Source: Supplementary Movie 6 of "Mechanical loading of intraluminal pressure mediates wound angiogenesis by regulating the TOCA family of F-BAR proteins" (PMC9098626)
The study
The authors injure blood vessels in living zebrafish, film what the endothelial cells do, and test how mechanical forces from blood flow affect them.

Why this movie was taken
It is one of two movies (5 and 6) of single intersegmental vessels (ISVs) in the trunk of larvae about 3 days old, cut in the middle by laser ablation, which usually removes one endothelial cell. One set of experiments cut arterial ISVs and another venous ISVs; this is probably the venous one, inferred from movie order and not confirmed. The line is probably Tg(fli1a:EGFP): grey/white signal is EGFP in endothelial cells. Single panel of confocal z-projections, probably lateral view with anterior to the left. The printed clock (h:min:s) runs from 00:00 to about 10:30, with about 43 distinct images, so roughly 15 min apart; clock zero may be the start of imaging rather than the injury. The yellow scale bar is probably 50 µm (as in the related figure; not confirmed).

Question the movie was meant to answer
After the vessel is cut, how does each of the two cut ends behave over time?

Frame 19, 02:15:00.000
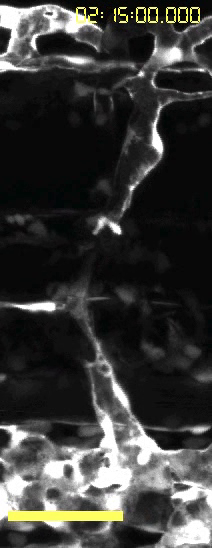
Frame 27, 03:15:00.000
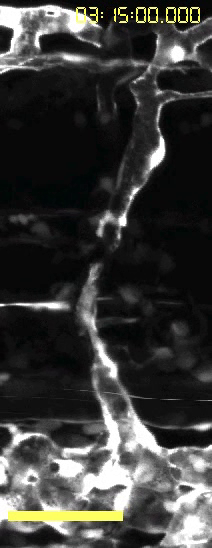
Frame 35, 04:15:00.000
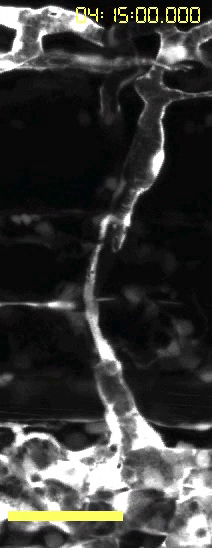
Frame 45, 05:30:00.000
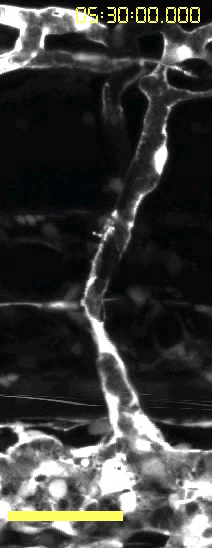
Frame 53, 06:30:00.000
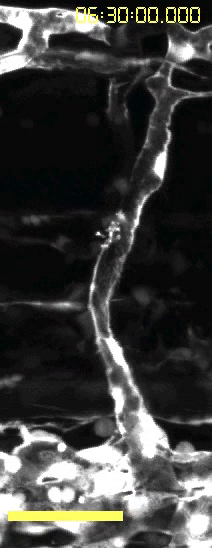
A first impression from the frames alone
A walled lumen appears along most of the bridge within one 15-minute interval. Frames: the bridge looks like a solid cord until 5:15. At 5:30 two thin walls enclose a dim space that ends about 30 µm past the looped dorsal prong if the bar is 50 µm. A very faint pocket on the posterior face of the bridge already covered about half that path from about 4:00. Inference: a thin-walled dorsal lumen may creep beside the cord and then inflate suddenly, so the lumen would form next to the cord rather than by hollowing it. Vacuole fusion or cells wrapping round a cavity could give the same images.

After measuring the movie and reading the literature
Part of a repaired vessel hollows within 15 minutes
In the one cut zebrafish vein filmed, part of a solid-looking cell bridge became a thin-walled hollow between two images taken 15 minutes apart; what opened it was not tested, though pressure-driven hollowing, already described in embryonic vessels, would fit.

What cannot be shown comes first. No tracer, membrane marker, z-slices or stopped heart is available for this vessel, so neither the force that opened the bridge nor the side from which fluid came was tested. There is one venous movie and one event.

A cut vein must bridge its gap and then make the bridge hollow. The legend confirms a venous intersegmental vessel imaged every 15 min from 0.6 h after injury, and the figure shows blood running dorsal to ventral, so the dorsal stump is upstream.

Within these limits the hollowing is real. Over about 17 µm the centre of the bridge was 0.66-0.88 as bright as its wall in seven successive images and 0.28 in the next. Those images are consecutive and drift is negligible. But the change is less complete and less sudden than described. The cord had already widened and dimmed centrally one image earlier. Its dorsal part widened steadily over about an hour. The most dorsal dark space is no brighter than the surroundings and may be a gap between two limbs. Beyond the hollow a bright body, probably the nucleus, kept the bridge closed for about another hour by eye; the measured plug was too irregular to confirm its retreat.

The faint pocket was detected in one 8 µm band only. There it is one-sided and absent before the bridge arrives, but it is one compression step high, its edge wanders, and neighbouring bands show little or no excess. A thin cell sheet, a thin tube and a halo remain possible.

The reader's inference, lumen beside the cord and not by hollowing it, fails ventrally: the former cord itself became hollow. Dorsally it is undecided. The best account is invasion of the bridging cell by the upstream lumen, as described in embryonic vessels, where plasma pressure inflates a transcellular lumen and the nucleus can obstruct it (related). Here pressure is inferred.

None of four arterial repair movies showed the same abrupt opening with a side pocket. Movie 5, the only one measured, had a smaller one-interval step followed by slow widening, so some abruptness may be ordinary.

The paper uses this vessel for elongation; its panels at 5.4 and 10.6 h bracket the opening without describing it. What remains new is a single example of a known process in venous repair, plus an unproven side pocket.

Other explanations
1. Cord hollowing or fusion of local vacuoles: about 20%. For: the ventral stretch hollows within the cord. Against: only one fixed dark dot (row ~272) and no row of vacuoles in seven earlier time points, but 15 min sampling can miss fusion. Test needed: fast imaging, membrane marker.
2. Cells spreading and wrapping round a cavity: about 20%. For: steady dorsal widening, sheet-like haze beforehand, dark dorsal hole that persists at ~16 to frame 71. Against: the ventral step and its end at a plug. Test needed: junction marker, z-slices.
3. Gap between two strands taken for lumen: about 50% for part of rows 246-262; unlikely for rows 280-318, where interior signal of ~30-90 against ~7-17 outside suggests walls in front and behind.
4. Faint haze is optical or compression halo: about 30%. For: one codec step high, found in one band only. Against: posterior side only, absent before the bridge arrives.
5. Drift, duplicated or dropped frames: below 5%. Focus was not tested separately.
Items 3 and 4 concern parts of the observation and are not exclusive with the rest.

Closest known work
Nearest: PMC4610218 (opened in passages). Unicellular zebrafish stalk cells form a transcellular lumen by apical membrane invagination, inflated from one or both sides under incoming plasma pressure; the nucleus may impede it and shift like a piston in a cylinder. Same: a hollow inside one bridge, stopping at a probable nucleus. Differs: embryonic arteries; here a venous vessel after ablation. What is left as new: an example in venous repair (n = 1) and, unproven, the faint side pocket.
PMC7603353 (opened): haemodynamic force, transcellular invagination and inverse blebbing; development, no repaired bridge in the passages read.
PMC8380458 (opened): invagination through an entire cell at anastomosis, and local luminal pockets between contacting tip cells by cord hollowing; closest to the pocket, but developmental.
PMC9098626 (source, opened): pressure-filled upstream stump, not the opening.
Herwig 2011, Lenard 2013 and Gebala 2016 known only as cited there; not opened.

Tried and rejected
Drift and duplicated or dropped frames checked and excluded. First width measure (last block) was contaminated by the myoseptum line near row 300 and missed thin detached walls; not used, replaced in checks. The solid-run measure of the plug was irregular and did not confirm the retreat seen by eye. Intensity of the dorsal hole cannot tell lumen from outside. Integrated signal does not prove redistribution: 1685 after opening lies within the earlier range of 1369-2174 but is 22% below the preceding image. The earlier wordings 'gradual' for Movie 5 and 'steady creep' for the pocket were withdrawn after rereading the numbers.

